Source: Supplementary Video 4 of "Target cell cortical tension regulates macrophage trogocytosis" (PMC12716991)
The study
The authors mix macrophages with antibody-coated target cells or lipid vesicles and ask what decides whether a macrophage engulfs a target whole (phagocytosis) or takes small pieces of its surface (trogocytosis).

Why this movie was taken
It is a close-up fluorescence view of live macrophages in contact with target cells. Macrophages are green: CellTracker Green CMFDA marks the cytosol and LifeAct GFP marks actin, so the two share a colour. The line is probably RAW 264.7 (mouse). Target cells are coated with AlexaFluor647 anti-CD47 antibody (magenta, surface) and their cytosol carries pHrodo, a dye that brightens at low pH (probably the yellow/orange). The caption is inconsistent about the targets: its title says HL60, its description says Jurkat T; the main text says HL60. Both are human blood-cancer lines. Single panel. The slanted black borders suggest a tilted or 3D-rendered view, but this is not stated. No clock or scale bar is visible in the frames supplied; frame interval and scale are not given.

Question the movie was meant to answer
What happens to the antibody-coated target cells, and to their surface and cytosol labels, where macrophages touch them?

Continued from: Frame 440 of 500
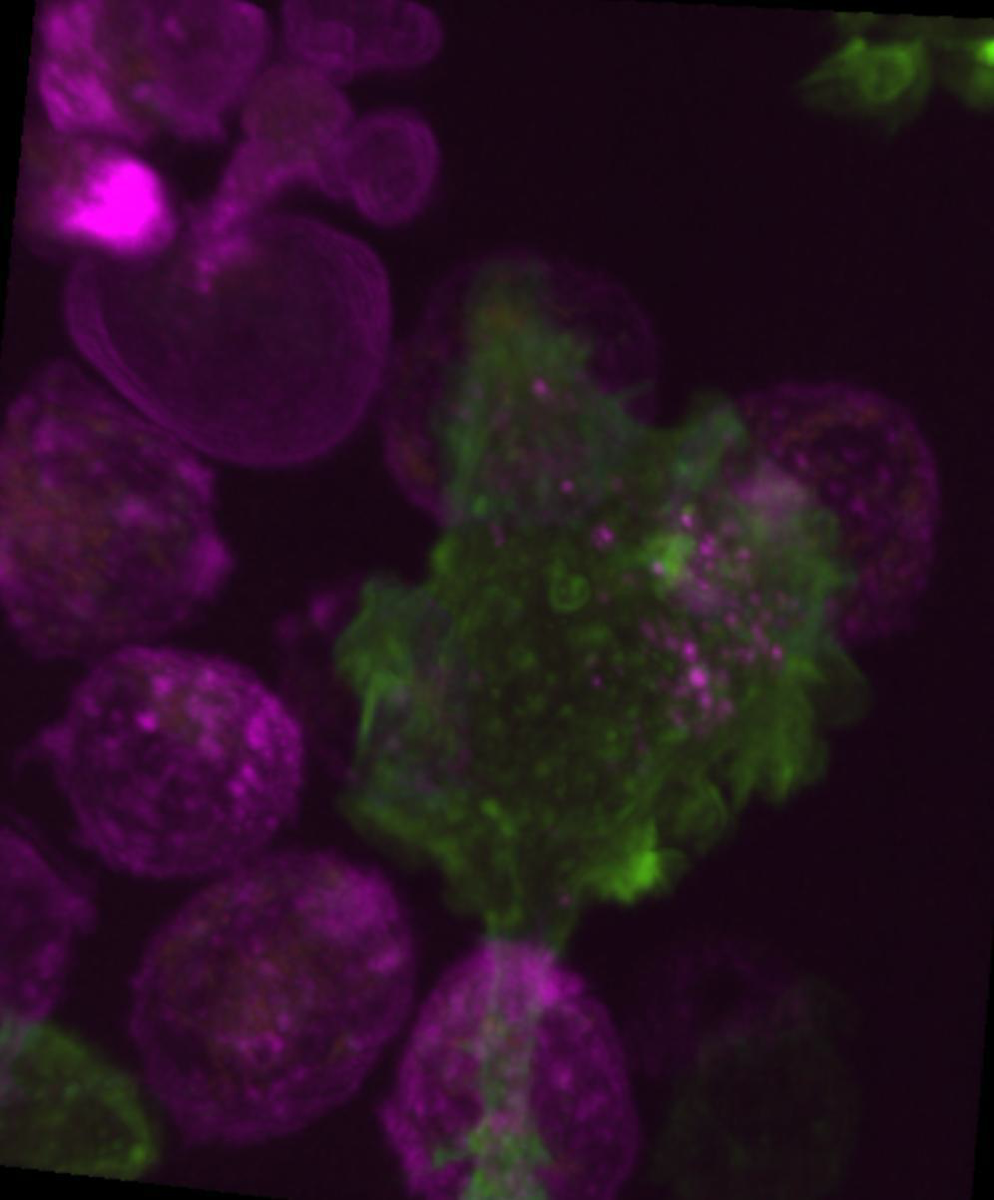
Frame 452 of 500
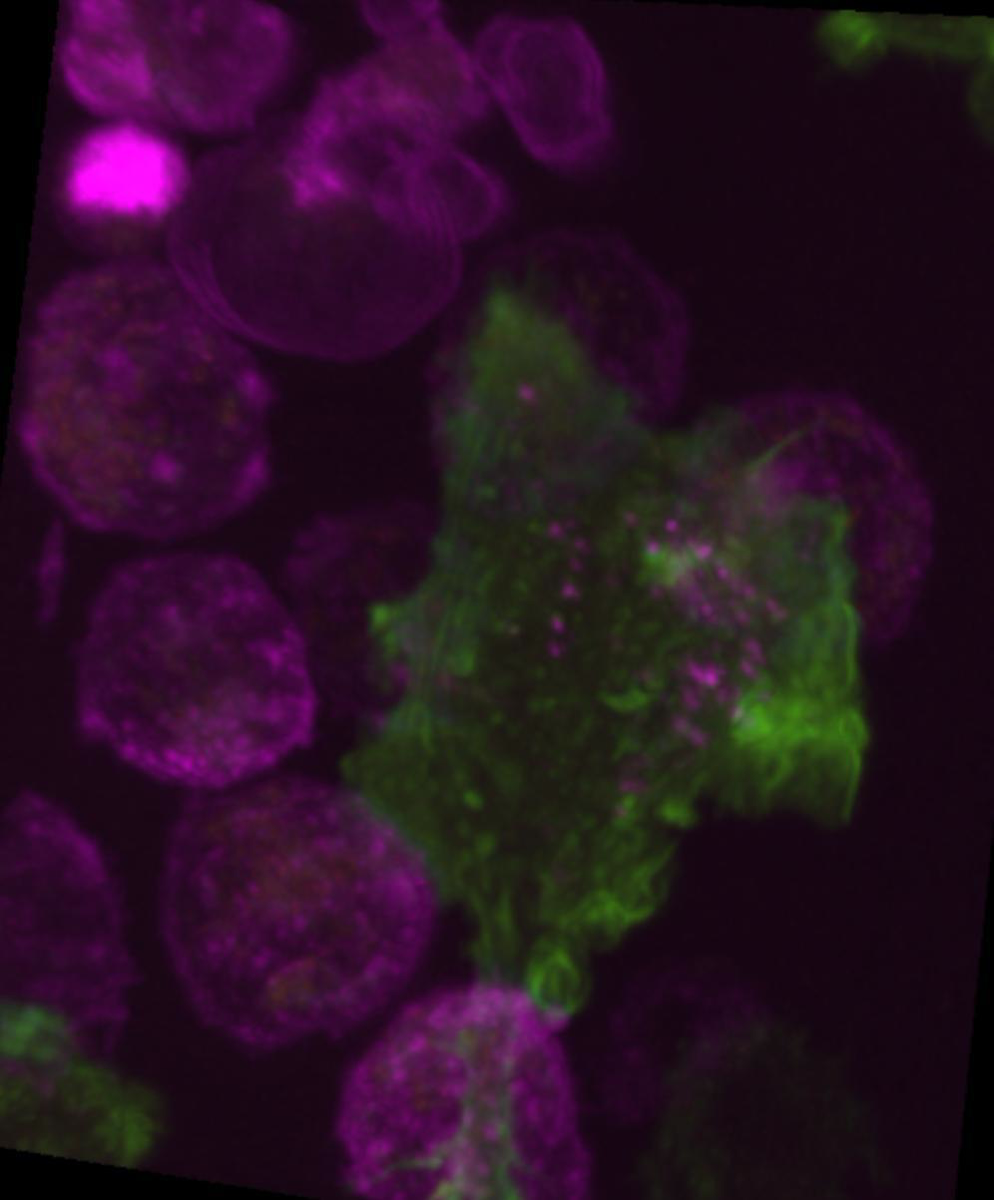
The macrophage throws up a large new ruffle at its most engaged target while anti-CD47 dots spread deeper over its body, in two remodelling steps with a hold between. The fanned lamellae first shrink to a short curled edge and scattered foci. A broad LifeAct/CMFDA-positive sheet with a dense folded band then flares below and across the target's near side, as a thin actin strand reaches over its face. The far rim stays exposed, so this still looks like ruffling beside the target rather than cup closure.

Several dots now form a loose row over the mid-body, clear of any target outline. As the view turns, the dots keep pace with the macrophage's own actin spots while the target's far surface shifts several times more, so they ride in or on the macrophage. In related work, RAW 264.7 cells take antibody from coated B cells as small dots that move inward and stream in a directed way (PMC3022012). Bites carried inward, perhaps along microtubules, are therefore the best reading, although surface transport remains possible and none shows clear pHrodo signal. The earlier mid-body actin ring is gone, and a hollow one appears at the neck beside the patched target, probably another ruffle or macropinocytic cup.

On the opposite flank, the lamella withdraws from the dim target to a compact spot, while another target comes to abut the macrophage. Its pHrodo crescent lies inside its own outline, so it does not report uptake.

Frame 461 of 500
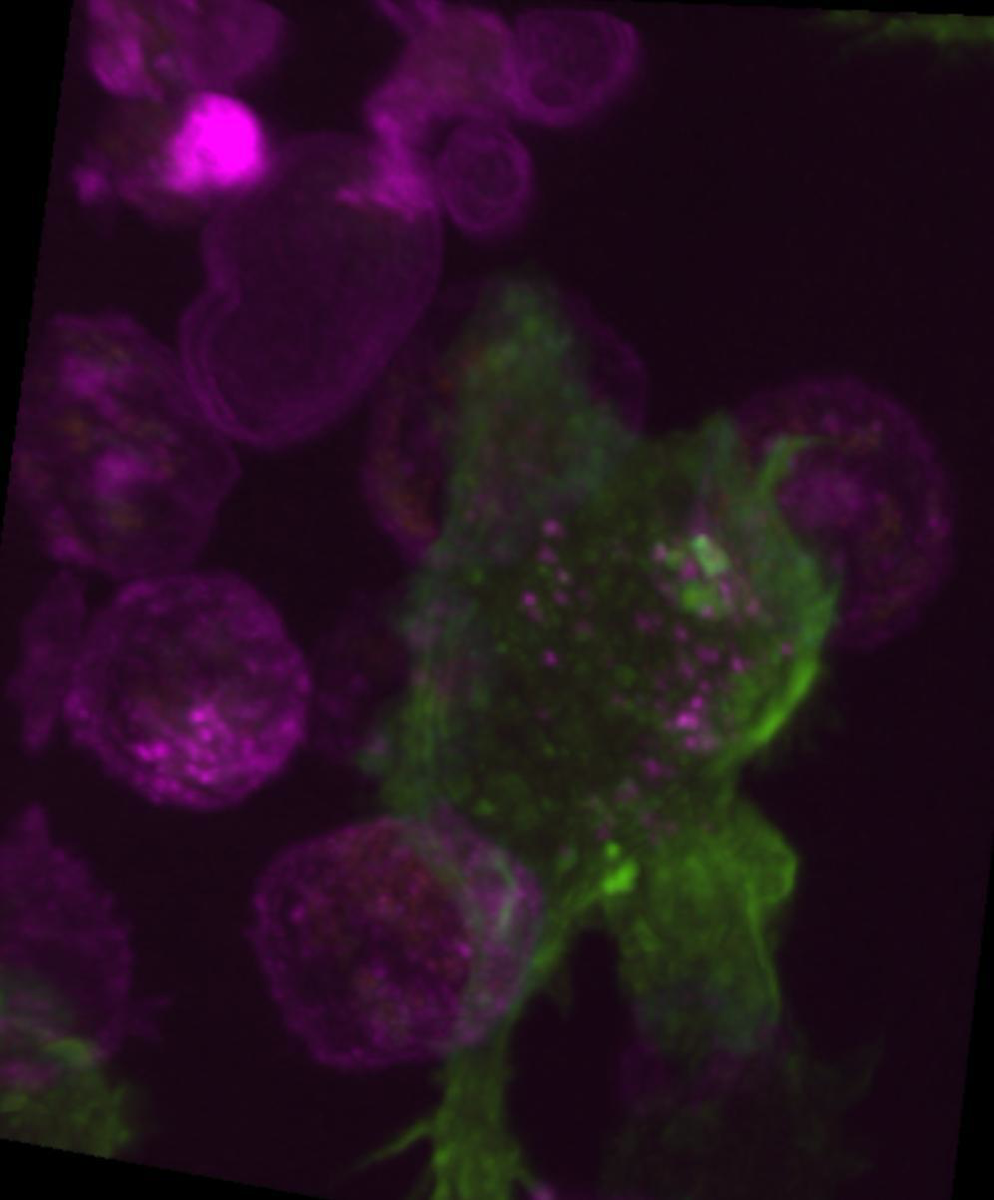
The macrophage swaps its large ruffle for a new lamella pointing elsewhere, while anti-CD47 dots stay over its body, in two remodelling steps with a hold between. The sheet at the most engaged target first contracts to a thick LifeAct/CMFDA edge, then thins into a smooth arc. Meanwhile a lamella grows from the neck side and reaches across a faint target that lies against another, dimmer macrophage, perhaps to probe it. The engaged target's far rim stays exposed, again with no closed cup.

The dot row regroups into a loose cluster, still clear of the engaged target. Its persistence through the ruffle's collapse fits carried-off bites, though severing is unseen and no dot shows clear pHrodo. At the contact, actin condenses into a few bright patches among antibody dots.

The patched target leaves the splayed fibres, which now appear bare, so it was only loosely held at most. The abutting target shifts over the neck, its antibody rim intact. The neck's hollow ring collapses to compact actin without visible cargo, favouring a ruffle. The ungripped giant bleb stretches into a kidney shape, confirming its compliance.

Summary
Anti-CD47 on the targets can engage macrophage Fcγ receptors, which in other work drive local actin assembly. Here one macrophage touches several targets but works one persistently, roughly doubling its own width as it spreads. It starts with small footholds (frame 1), then spreads an actin meshwork over that target's near face while anti-CD47 clumps within it (frames 26–116). By frame 176, actin spots and rings are packed among antibody clumps, suggesting many local pulls. Lobes and ruffles then advance and retreat (frames 236–266, 316–424) without closing a cup, and the target's far side stays outside. Distinct anti-CD47 dots over the exposed macrophage body rise from at most one through frame 176, to about 5–8 from frame 251 to 368 and 12–19 from frame 430. One dot is surrounded by an actin ring that shrinks and disperses, leaving small dots beside it (frames 341–366). Bites taken from the target and carried inward would explain this, though no severing is seen. Most contacts with other targets are weaker or transient, but a second macrophage also pairs actin with anti-CD47 clumps on its own target (frames 116–311). The movie shows 29 time points, each held while the view turns or zooms; without a clock, real rates are unknown.

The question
The movie answers partly. Where the macrophage works its main target, anti-CD47 gathers into actin-associated clumps (frames 116, 176, 266), and small antibody dots later lie over the macrophage, clear of that target (frames 351, 440–461). As the view turns, these dots move with the macrophage's own actin spots and not with the target's far surface, so they belong to the macrophage's layer. The target stays round, close to its starting diameter and unengulfed at frame 461. Trogocytosis is therefore the best reading, and whole-target phagocytosis is not seen at this contact. In related work, RAW 264.7 cells take antibody from coated B cells as small dots that spread through the cell (PMC3022012). The evidence here falls short of proof: no dot is followed through severing, internal and surface-bound dots cannot be separated, and free antibody-positive particles exist (frames 391–410). The main target's antibody signal falls by about two fifths from frame 318 to 461, but other targets range from nearly steady to a fall of about a third, so this alone does not show removal. The cytosol label gives no clear answer: pHrodo stays within target outlines and no dot exceeds its surroundings, so neither cytosol transfer nor acidification is shown.

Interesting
1. The macrophage works one target intensely, yet only loosely contacts the more densely labelled patched target (frames 176, 266, 351). Fc engagement or target mechanics may matter more than antibody amount; one model predicts that soft, slack targets are bitten and tense ones engulfed (PMC12869388). Confidence is moderate for the difference, low for the cause. Test by varying antibody density and target cortical tension, with an Fc-blocked control.

2. Antibody-bearing dots disperse without clear pHrodo (frames 351, 461). They may carry little cytosol, be unacidified, or remain outside. In RAW 264.7 cells, transferred antibody can carry much or little target membrane (PMC3022012). Confidence is fairly high for the pattern, low for the explanation. Test with a pH-insensitive target-cytosol dye, a lysosome marker, quenching of surface antibody and volumetric tracking; nocodazole would test microtubule transport.

3. An ungripped target carries a giant, deformable, antibody-lined bleb (frames 326–461). It probably reflects death with membrane detached from the cortex, perhaps from antibody, light or an unseen earlier attack. Confidence is fairly high for a bleb, low for its cause. Test with annexin V and membrane-integrity dyes, using antibody-only, macrophage-free and low-light controls.

